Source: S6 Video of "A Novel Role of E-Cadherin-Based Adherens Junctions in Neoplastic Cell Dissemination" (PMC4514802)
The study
The authors seed transformed rat epithelial cells sparsely onto a confluent monolayer of normal rat epithelial cells in a glass bottom dish, film how the two interact, and test what E-cadherin-based cell-cell adhesion does in this.

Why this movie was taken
Other movies in the study view the cultures from above; this one gives a vertical section (confocal XZ view) to follow one transformed cell in relation to the monolayer and the glass beneath it. Green is EGFP in an IAR-6-1 cell (transformed with dimethylnitrosamine, expresses E-cadherin but not N-cadherin). Red is mKate2 in the normal IAR-2 monolayer. Both are used to tell the two cell types apart; neither marks junctions. Single panel, live confocal imaging, the middle slice of a time-lapse Y-stack. The glass is below the red layer, at the bottom of the frame. The printed clock is in minutes, from 0' to 200', over 41 frames (about 5 min apart if evenly spaced). No scale bar is visible in the frames checked.

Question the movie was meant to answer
Seen from the side, how do the shape and position of a transformed cell relative to the normal monolayer and the glass change, if at all, over time?

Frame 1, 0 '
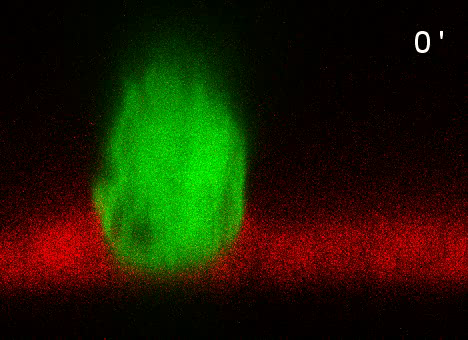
A single transformed IAR-6-1 cell sits partly embedded in a sheet of normal IAR-2 cells, still compact and tall, and has not spread on the glass. In a confluent epithelium like this one, neighbours are normally held together by E-cadherin linked through catenins to actin, while integrins anchor their bases to the substrate. A cell arriving from above therefore meets other cells' surfaces first, and can reach the glass only if the contacts between those cells open. IAR-6-1 keeps E-cadherin, so it could in principle form adhesions with the normal cells and pull on them; the movie asks whether it stays on top, inserts or passes beneath. Cytoplasmic EGFP and mKate2 show which cell is which, not where junctions are.

At 0', most of the EGFP body rises above the monolayer, while its rounded base lies within the mKate2 layer, with normal cells flanking it on both sides. A thin, dim mKate2 signal persists under the base, so normal cytoplasm probably still separates it from the glass, although axial blur, which also exaggerates height, makes this uncertain. A small bulge contacts the neighbour at one flank, possibly an early protrusion. The EGFP-poor pocket near the base is probably a vacuole or other organelle that excludes EGFP. One frame cannot tell whether the cell is sinking or held in place.

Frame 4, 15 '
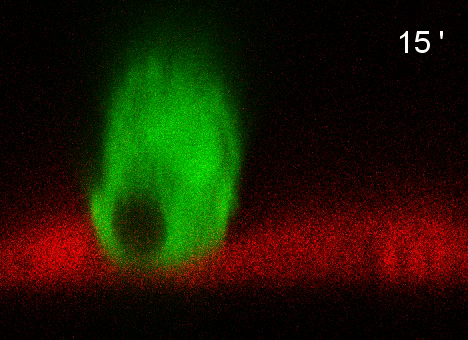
The transformed cell neither sinks nor spreads over these 15 minutes; the main change is inside it. The EGFP-free pocket near its base grows from a faint patch into a sharp, round compartment more than a third of the cell's width, mostly by 10', then only slightly more. Its smooth outline fits a fluid-filled vacuole, probably swelling by water uptake or fusion of endocytic vesicles such as macropinosomes. A vacuole drifting into this optical slice would look similar. It is unlikely to be the nucleus, which free EGFP normally enters, or an engulfed normal cell, since mKate2 inside is very weak.

The base stays at the same depth, with mKate2 still beneath it, so there is no sign yet that it has reached the glass. One side of the base narrows slightly and normal cytoplasm occupies that space. The flank bulge changes shape without advancing, more like surface ruffling or blebbing than directed invasion.

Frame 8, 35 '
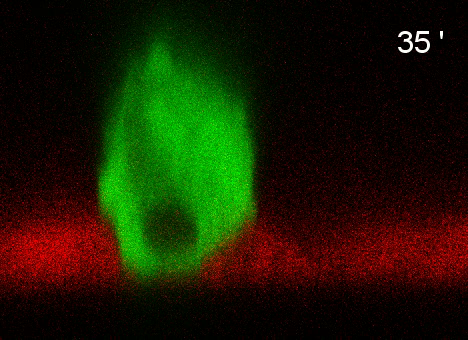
The transformed cell begins to work its base down through the monolayer, as a narrowing wedge rather than by sinking whole. The base on the vacuole side extends deeper from 20', nears the lower edge of the mKate2 layer by 25', eases back slightly at 30' and is there again by 35', when the normal signal beneath it has thinned to about a fifth of that in the surrounding sheet. It is therefore probably close to the glass, though axial blur prevents calling contact. The wedge also shifts sideways with the body between 25' and 35', so it probes rather than anchors. The opposite side of the base draws in, leaving the cell body overhanging its neighbour, whose cytoplasm fills the space below.

This shape fits an actin-driven protrusion pushing into a gap between normal cells, perhaps with their contacts loosening or being pulled apart; neither junctions nor forces are visible. The flank bulge swells outward at 30' and is largely withdrawn by 35', so that protrusion is transient. The vacuole has stopped growing. Most of the body remains above the monolayer, with no spreading yet.

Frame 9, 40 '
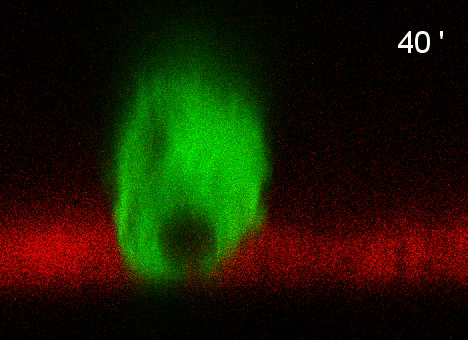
The transformed cell keeps the foothold it gained by 35' but goes no deeper, while the body above it changes shape. The pointed apex is lost and the cell becomes shorter and rounder, and its upper part shifts away from the side where the flank bulge had been, leaving that side smooth. The deep edge of the base on this side hardly moves. Such a fixed base under a mobile body suggests that the base is held, by adhesion to neighbours or substrate or simply by being wedged between cells. The rounding probably reflects cortical actomyosin contraction and withdrawal of the apical protrusion, although the apex may partly have left this slice.

The vacuole moves sideways with the body and settles slightly lower, leaving only a thin, dim EGFP rim beneath it. Some mKate2 still shows there, so glass contact remains unproven, and the overhung neighbour is still in place. The cell shows no sign of spreading beneath the monolayer.

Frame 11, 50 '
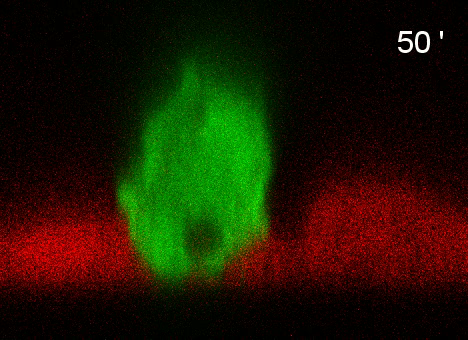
The transformed cell still holds its foothold at the same depth, though foothold and body slide together towards the overhung side by about a tenth of the cell's width by 45', so the base is not rigidly fixed. The normal sheet on that side is now changing shape too. Beyond the overhung neighbour's edge, normal cytoplasm begins to heap up by 45' and by 50' forms a broad dome roughly one and a half times the sheet's usual height, while the strip nearest the transformed cell stays low. A normal cell may be contracting or retracting its edge and bunching up, perhaps with altered tension at its contacts. Mitotic rounding, or a taller cell moving into this slice, would look similar, and nothing shows that the transformed cell caused it.

The transformed cell's vacuole keeps its size until 45', then looks about a third narrower by 50', either by losing fluid or because the slice now cuts it off centre. The cell also extends a thin apical spike and a small lip over the opposite neighbour, so its surface stays active. At the base, one EGFP lobe reaches the floor of the normal layer with only about a fifth of the usual mKate2 left there. Glass contact by this lobe is plausible, although normal cytoplasm persists in the notch between it and a second lobe.

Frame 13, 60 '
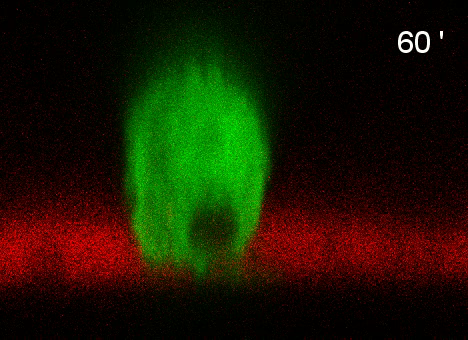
The transformed cell loses its first deep foothold in this view and shows a new, narrower one. The broad lobe on the lip side, still at the floor of the normal layer at 55', ends well above it by 60', and mKate2 again lies beneath it. A narrow EGFP tip now reaches down under the vacuole's edge, about a third of a cell width away, and a dim EGFP haze lies low on the side of the formerly overhung neighbour. The cell may be retracting one basal protrusion while probing with others, but the haze could be axial blur, so spreading on the glass is not established.

Much of this change coincides with a probable shift of the slice. Between 55' and 60' the vacuole, absent at 55', returns, the body widens, the lip disappears and the normal cells change pattern on both flanks at once. The first lobe may therefore have been left outside the slice rather than withdrawn, and the vacuole more likely moved through the slice than emptied and refilled.

The normal cells' dome lowers by 55' and is gone by 60', when cytoplasm beside the transformed cell looks thicker. The fall to 55' may be a contraction relaxing, but the final disappearance cannot be separated from the shift, so it does not argue against mitotic rounding.

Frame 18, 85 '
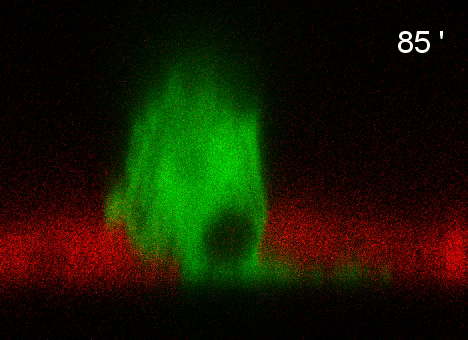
The transformed cell has now pierced the monolayer and begun crawling beneath it. The narrow basal tip seen at 60' becomes a stalk by 65-70', in which EGFP has already replaced nearly all mKate2 down to the lower edge of the normal layer, so the cell has very probably reached the glass by then. The stalk broadens into a foot spanning more than the vacuole's width by 85'.

From this foot a thin EGFP sheet runs under the formerly overhung neighbour, short until 75', then extending quickly to almost one body width by 85'. mKate2 remains above it, so the normal cell is being undercut rather than pushed aside. This fits an actin-driven lamella gripping the substrate through integrins; its patchy signal suggests uneven thickness or passage through the slice. The haze at 60' was therefore probably its beginning, not just axial blur.

On the opposite side the cell still overhangs normal cytoplasm, with a small new flank bulge. The body begins to sink once the stalk is down, its EGFP share above the monolayer falling from about 83% to 76%. Most of its volume remains above the sheet, so penetration precedes body transfer.

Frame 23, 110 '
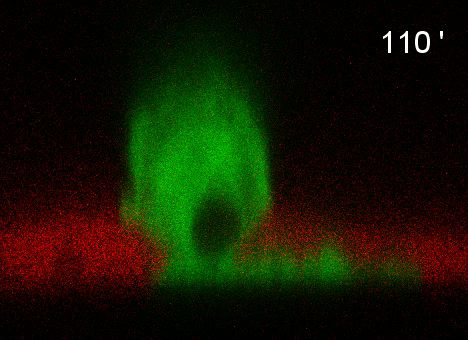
The transformed cell consolidates its hold beneath the monolayer while its body stays above, giving it an hourglass shape. The sheet under the undercut neighbour lengthens only slightly and unevenly: it nears its present reach by 95', draws back a little at 100', then advances again. It also fills in and thickens, with a local mound by 110', as the mKate2 above it becomes thinner and dimmer. Cytoplasm is probably entering the lamella, although ruffling or a thicker part moving into the slice could add to this.

The foot also widens steadily toward the opposite side, replacing mKate2 at the bottom, so the cell is now spreading in both directions, probably on integrin adhesions. Normal cytoplasm narrows the cell above the foot on both flanks, the vacuole side by 110'. The vacuole rises slightly, perhaps squeezed upward by this neck or carried by internal flow. Neighbours evidently stay close around the penetrating stalk, but whether E-cadherin holds them there is not shown. Bulk body transfer has not yet happened.

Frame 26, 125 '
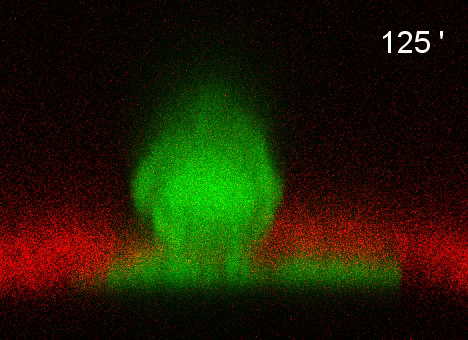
The transformed cell now undercuts the normal cells on both sides, giving it a broad base beneath the monolayer. The sheet on the vacuole side keeps its reach until 115', retracts by about a third of a body width by 120', then partly re-extends by 125' as a flatter, more even layer. This fits a lamella cycling between actin-driven protrusion and actomyosin retraction. Its mounds are lower by 120' and gone at 125', so they were probably ruffles or a thicker part passing through the slice.

On the opposite side, the foot widens only slightly before 120', then by 125' a wedge reaches about 0.4 body widths farther under the neighbour, with mKate2 still above it. In the same step the vacuole vanishes, the body outline changes abruptly, the normal cells' pattern shifts and both fluorescent signals brighten together. The slice and imaging settings have therefore probably changed, so part of the wedge may already have existed out of view, and the brightening is not evidence of increased expression. Spreading both ways probably secures the cell on the substrate rather than committing it to one direction.

The body is also coming down as the base broadens. It becomes shorter and rounder, and the share of its EGFP above the monolayer falls from about 69% at 110' to 65% at 120', before the brightening, and 61% at 125'. Most of it still stands above a narrower neck.

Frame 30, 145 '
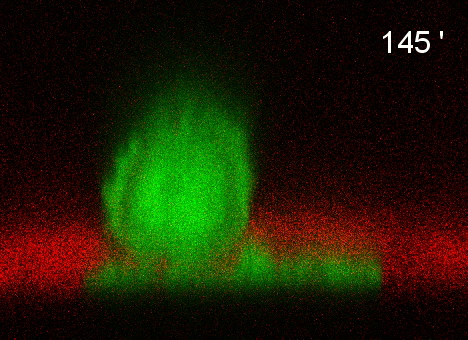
The transformed cell shifts toward the more recently undercut neighbour without transferring more of its bulk beneath the monolayer. On that side the wedge fills in and its dense edge gains about a tenth of a body width by 135', then holds, while its faint outer edge hardly moves. The older sheet, on the former vacuole side, keeps its reach to 130', retracts to 140' and barely recovers, while the body moves steadily by about a fifth of its width. Because the two edges do not move together, simple field drift is unlikely. This is a modest bias away from the two-way anchoring I inferred at 125': probably adhesion and traction at the wedge, with actomyosin retraction opposite.

EGFP fades in the neck by 145' and some mKate2 appears there, leaving a small mound beside it on the older sheet. The connection has probably narrowed or moved partly out of this slice; separation of body from foot is not shown.

A thin flap on the leading flank fits membrane ruffling. The brighter oval core may be the EGFP-filled nucleus, still mostly above the normal cells; if so, its size could limit passage. The vacuole has not returned.

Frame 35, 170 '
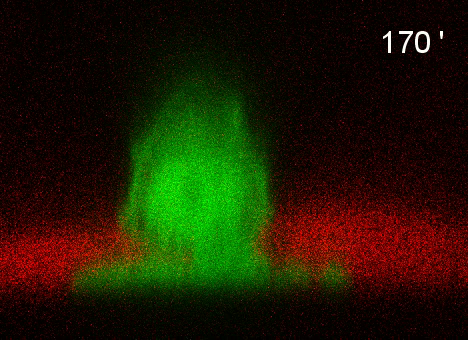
The transformed cell rebuilds a thick connection between its body and its foot, while the older sheet withdraws. From 160' an EGFP-filled column strengthens on the former vacuole side of the neck, reaching the basal layer as a broad pillar by 170'. This supports narrowing or movement out of the slice at 145', not separation. Cytoplasm is probably flowing down through the gap, although a thicker part of the neck entering the slice would look similar. The balance of EGFP above and below the neck hardly changes, so the pillar is not yet a further descent of the body.

The older sheet becomes patchy, shortens slowly until 165' and faster by 170', as mKate2 thickens above it; normal cytoplasm is probably reoccupying that space. The opposite wedge advances slightly until about 155' and then holds. Yet from 160' the body moves back toward the shrinking sheet, so the directional bias I inferred at 145' was not sustained; actomyosin may be drawing sheet and body together.

The bright core, now with a dim centre that could be a nucleolus, still sits mostly above the monolayer, fitting a nucleus that has not passed. An EGFP-poor pocket returns at 155-160' and fades by 170'.

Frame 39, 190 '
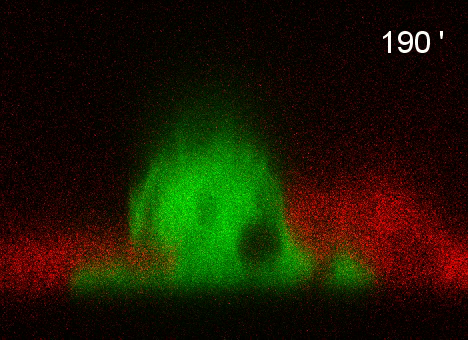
The transformed cell opens its neck and settles a further step into the opening. On the vacuole side, the mKate2 notch at its neck disappears by 175', and by 190' that flank flares into a broad skirt at the base. The body hardly descends until 185', then its apex drops and the EGFP share above the monolayer falls from about 62% to 55%, a smaller step than the descent that accompanied foot spreading. The probable nucleus, its dim centre sharper, settles slightly lower. Cytoplasm is probably flowing down through the widened gap, perhaps driven by cortical contraction, though the opposite flank remains notched and the nucleus has not clearly passed. The vacuole reappears at 185' and enlarges at monolayer depth, by swelling or entering this slice.

The older sheet keeps shortening to 185', then regains and exceeds its 170' reach by 190' as a mound. Its withdrawal was therefore temporary, unless a neighbouring part of it entered the slice. Dim EGFP across the mKate2 gap behind the mound suggests a link lying partly outside this slice. The opposite wedge holds its reach but thins.

Above the older sheet, the normal neighbour heaps up from 175' to about twice the sheet's usual height at 185', then lowers and spreads against the transformed cell by 190'. It may be contracting or displaced by the invader; cause is not shown.

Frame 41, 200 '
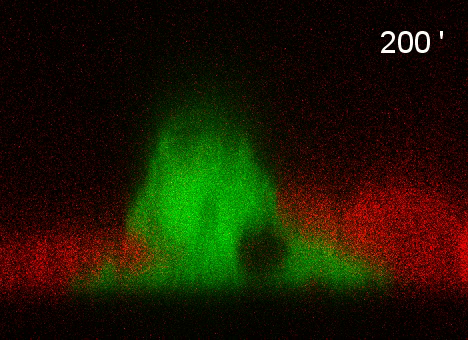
The transformed cell rebuilds a continuous, thicker advance beneath the normal neighbour on the vacuole side. By 195' EGFP replaces the mKate2 gap between its skirt and the distal mound, and by 200' the two form one broad wedge with a slightly farther reach. This supports a persisting link at 190', with cytoplasm probably entering the lamella or a thicker part moving into the slice. The enlarged vacuole sits lower, near the base.

The neighbour's mKate2 thins into a cleft above this wedge at 195', leaving a strip against the invader and a dome beyond. By 200' the dome spreads back and the cleft largely closes, fitting transient retraction and re-spreading rather than lasting loss of contact.

The opposite wedge keeps its reach but becomes patchy. The apex rises briefly and falls back, while the probable nucleus remains mostly above the sheet. After 200', the cell has pierced and undercut the monolayer, spreading along the glass very probably, but has not completed its transfer. E-cadherin's role remains untested here.

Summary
The transformed cell invades the epithelium feet first. It opens a narrow path between normal cells, anchors beneath them, and lowers its body while the foot spreads. From 0' to 15' it sits tall and partly embedded, with normal cytoplasm probably still under its base. A wedge nears the floor of the normal layer at 25-35' and stays there to 55', but is gone from view at 60', withdrawn or lost to a probable shift of the slice. A second, narrower stalk replaces the mKate2 down to the floor at 65-70'. By 85' it has become a foot and sent a thin sheet beneath one neighbour, and by 125' the opposite neighbour is undercut too. Over the same period most of the visible descent occurs: the share of EGFP above the monolayer falls from about 82% at 70' to 61% at 125'. It then hardly changes until 185', while the sheets extend and retract unequally and the body shifts above a neck, narrowest in view at 145'. The neck thickens from 160', and a smaller drop leaves about 54% above the sheet at 200'. Actin-driven protrusion, integrin adhesion and actomyosin contraction probably power these steps, but none was labelled.

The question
The movie answers the question clearly for shape and position in this one cell. The cell changes from a compact body on and partly within the monolayer (0', 40') to one that penetrates it and spreads beneath normal cells on both sides (125', 145', 200'). mKate2 above the EGFP sheets shows undercutting rather than simple displacement of neighbours. Glass contact is very probable from 65-70', and plausible for the earlier wedge, but is limited by axial blur and the unmarked glass surface. Transfer of the body is incomplete at 200'. A single slice, which probably shifts at 55-60' and 120-125', cannot show the whole opening, so events in those intervals are less secure. E-cadherin's role and the fate of junctions are not tested here. In the study's matching side view, an IAR-6-1DNE cell stays rounded on the sheet, with continuous mKate2 beneath it for 190', so a rounded transformed cell does not simply sink through.

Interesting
1. The probable nucleus comes down during foot spreading but then stays mostly above the monolayer to 200', so nuclear passage may limit transfer. I am moderately sure of the lag, less of the nuclear identity. A DNA or lamin label, with lamin A/C depletion or myosin inhibition, would test this.

2. A large EGFP-free vacuole grows by 10-15', disappears and returns, and lies near the base at 200'. It could be a macropinosome that helps change volume or shape, or be incidental. Its presence is certain, its dynamics are not, because both main disappearances fall near probable slice shifts. Full 3D imaging with dextran uptake and macropinocytosis inhibitors would help.

3. The undercut neighbour heaps to about twice the sheet's usual height at 185', thins into a cleft at 195' and partly re-spreads by 200'. It may lose basal adhesion and contract while resisting displacement. Confidence is low, since a similar dome at 45-50' preceded undercutting. Labelled paxillin, E-cadherin and myosin, with distant neighbours as controls, would test this.

